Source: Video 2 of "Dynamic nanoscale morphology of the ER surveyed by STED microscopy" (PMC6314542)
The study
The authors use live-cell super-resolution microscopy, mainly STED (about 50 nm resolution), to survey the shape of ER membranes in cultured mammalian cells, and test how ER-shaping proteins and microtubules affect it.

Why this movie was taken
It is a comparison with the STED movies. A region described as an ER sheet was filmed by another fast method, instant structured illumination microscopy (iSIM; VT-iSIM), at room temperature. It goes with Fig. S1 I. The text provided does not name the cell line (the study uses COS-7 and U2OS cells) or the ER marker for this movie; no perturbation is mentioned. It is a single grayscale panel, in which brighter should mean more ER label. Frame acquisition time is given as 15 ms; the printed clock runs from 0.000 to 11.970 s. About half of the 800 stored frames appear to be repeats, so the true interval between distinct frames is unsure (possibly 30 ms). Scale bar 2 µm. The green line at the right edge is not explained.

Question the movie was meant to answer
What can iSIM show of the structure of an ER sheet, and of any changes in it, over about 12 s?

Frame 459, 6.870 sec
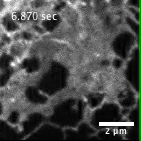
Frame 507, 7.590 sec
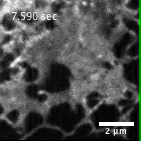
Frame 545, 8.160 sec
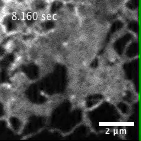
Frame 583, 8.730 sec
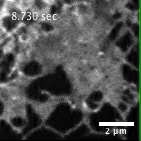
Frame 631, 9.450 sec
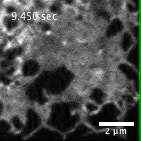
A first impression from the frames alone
A straight cleft nearly 3 µm long splits the sheet and its inner part reseals within a fraction of a second. Seen: separate dark patches at 7.68-7.86 s join into a continuous slit by 7.98 s. The slit straightens by 8.07 s, pinches off a small dark hole at its inner end and refills from there by about 8.34 s, leaving a shorter slit. Inference: the region may already have been a row of perforations or apposed tubules that unzip and rezip, since continuous sheet would have to be cut and fused. A moving organelle, actin structure or microtubule could also part it. The patchy start favours linking of pre-existing weak points over a single crack tip.

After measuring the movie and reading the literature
A fast-moving dark front slits an ER sheet
Once, in one living human cell, a dark front ran into a flat ER sheet at about 3.5 µm per second and left a slit nearly 3 µm long, whose inner part closed again within about a third of a second.

This is one event in one cell (1 of 1 main movie; 0 of 2 short movies of other cells). Two tests that its cause needs, an organelle or cytoskeleton channel and a z-stack, do not exist. What opened the sheet, and whether membrane was cut, are therefore untested.

The event itself is real. In a U2OS cell with GFP-Sec61β in the ER membrane, a dark line extends into the right-hand part of the sheet from 7.6 to 8.1 s until it is about 2.9 µm long, though its upper 1 µm or so lay in an already dim zone. It straightens. A bridge forms near its inner end, the small hole cut off there is gone by 8.31 s, and a shorter slit remains.

The manner of opening is not what the first reader favoured. If weak points had linked up, a kymograph should show dark points at fixed places before they join. It shows one diagonal front. Points along the path darken in order, and from 1.63 µm inward none had been dark before. The front moves at about 3.5 µm/s (R2 about 0.99 at four of five cut-offs), and its score is almost three times the highest of 1,758 control placements. The same kymograph displays a separate older hole, so fixed holes of that size would have shown. Holes too small for iSIM could have been missed.

Just behind the tip the dip is deep, about 0.78, and 0.6-1.0 µm behind it shallower, 0.38-0.56. The front bends round a fairly fixed bright spot, and the later bridge forms where that spot was. I infer that an unlabelled object, perhaps a vesicle or endolysosome, travelled along the sheet. Three measurements weaken this. The head is not measurably wider than its wake. The dips are shallower than a clean gap of the fitted width should give. Little of the lost signal appears beside the slit. A sheet pushed out of focus, or a tear under tension, therefore remain serious rivals.

The paper uses this movie only to compare resolution; its figures and legends do not describe the slit. Its nearest result is much smaller, mobile, transient nanoholes. Published work also holds that moving organelles lead ER tubules, with mean growth near 1 µm/s. What is left as new is a single micrometre-scale slit opened by one fast front: a new case of a known kind.

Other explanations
1. Out-of-plane bending, or incomplete clearing of an uncut sheet (30%, raised after). For: the head starts as a diffuse dim patch (frames 497-511). With the measured edge blur (sigma about 77 nm), a full gap of 0.3-0.4 µm should give a dip of 0.95-0.99, or roughly 0.85 after allowing for the 0.11 floor of a known opening, yet the head reaches 0.78 and the slit 0.62-0.77. Lost central signal is mostly not recovered in the flanks: centre 1.01 to 0.58, flanks up by only about 0.06 each. Against: a sharp continuous dark line by 531-539; a narrower true gap (100-200 nm) or motion blur would also give shallow dips.
2. Tension-driven tear or edge retraction without an object (16%). For: straightening, quick closure, no proven wide head. Against: steady speed, the shallower zone behind the tip, the detour.
3. Unzipping and rezipping of existing perforations or apposed tubules, the first reader's favoured idea (6%). For: frames 515-521 show two dark patches with a pale gap. Against: the inner patch is moving, points darken in order, none was dark before; this meets the reader's own refutation. Holes below iSIM resolution cannot be excluded as weak points.
4. Noise, splice or drift (about 1%): excluded by the null, frame check and the stable bright spot.

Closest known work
Nearest: PMC6314542 (source; passages, figures, supplement opened). Same: mobile, transient openings in ER sheets within a second, with models of their formation and closure. Differs: about 100 nm holes; no micrometre slit and no front speed. What is left as new: one micrometre-scale slit that opens by a single front at about 3.5 µm/s and partly recloses.
PMC11494354 (opened, passages): says new tubules can grow attached to moving endosomes, lysosomes and mitochondria, and loops close under tension; tubule growth 1.09 ± 0.75 µm/s. Differs: tubules, slower, no sheet splitting in the passages read.
PMC8355327 (opened, passages): tubule dynamics; cites organelle contacts as remodelling the ER; its methods exclude sheets.
PMC8732269 (opened, passages): U2OS Sec61β ER distribution; no slit in the passages read.
PMC8316374 (abstract only): SNX19 tethers endolysosomes to the ER and slows them.

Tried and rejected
Head tracking by local minima failed and a second version followed the edge loosely (4.5 µm/s path length), so the kymograph tip was used. My earlier claim that the head is wider than its wake, from a simple half-depth width, did not survive dip fitting and is withdrawn; only the depth difference is kept. Narrowing of the later slit is also withdrawn. The depth profile is not perfectly monotonic (0.38 at 0.8 µm, 0.50 at 1.0 µm behind the tip). A top-hat survey for thin slits mostly returned edges of known openings, so no event rate is claimed. Ten searches found no running slit in an ER sheet, but did not return several likely papers on lysosome-led ER remodelling, so absence from print is not established.

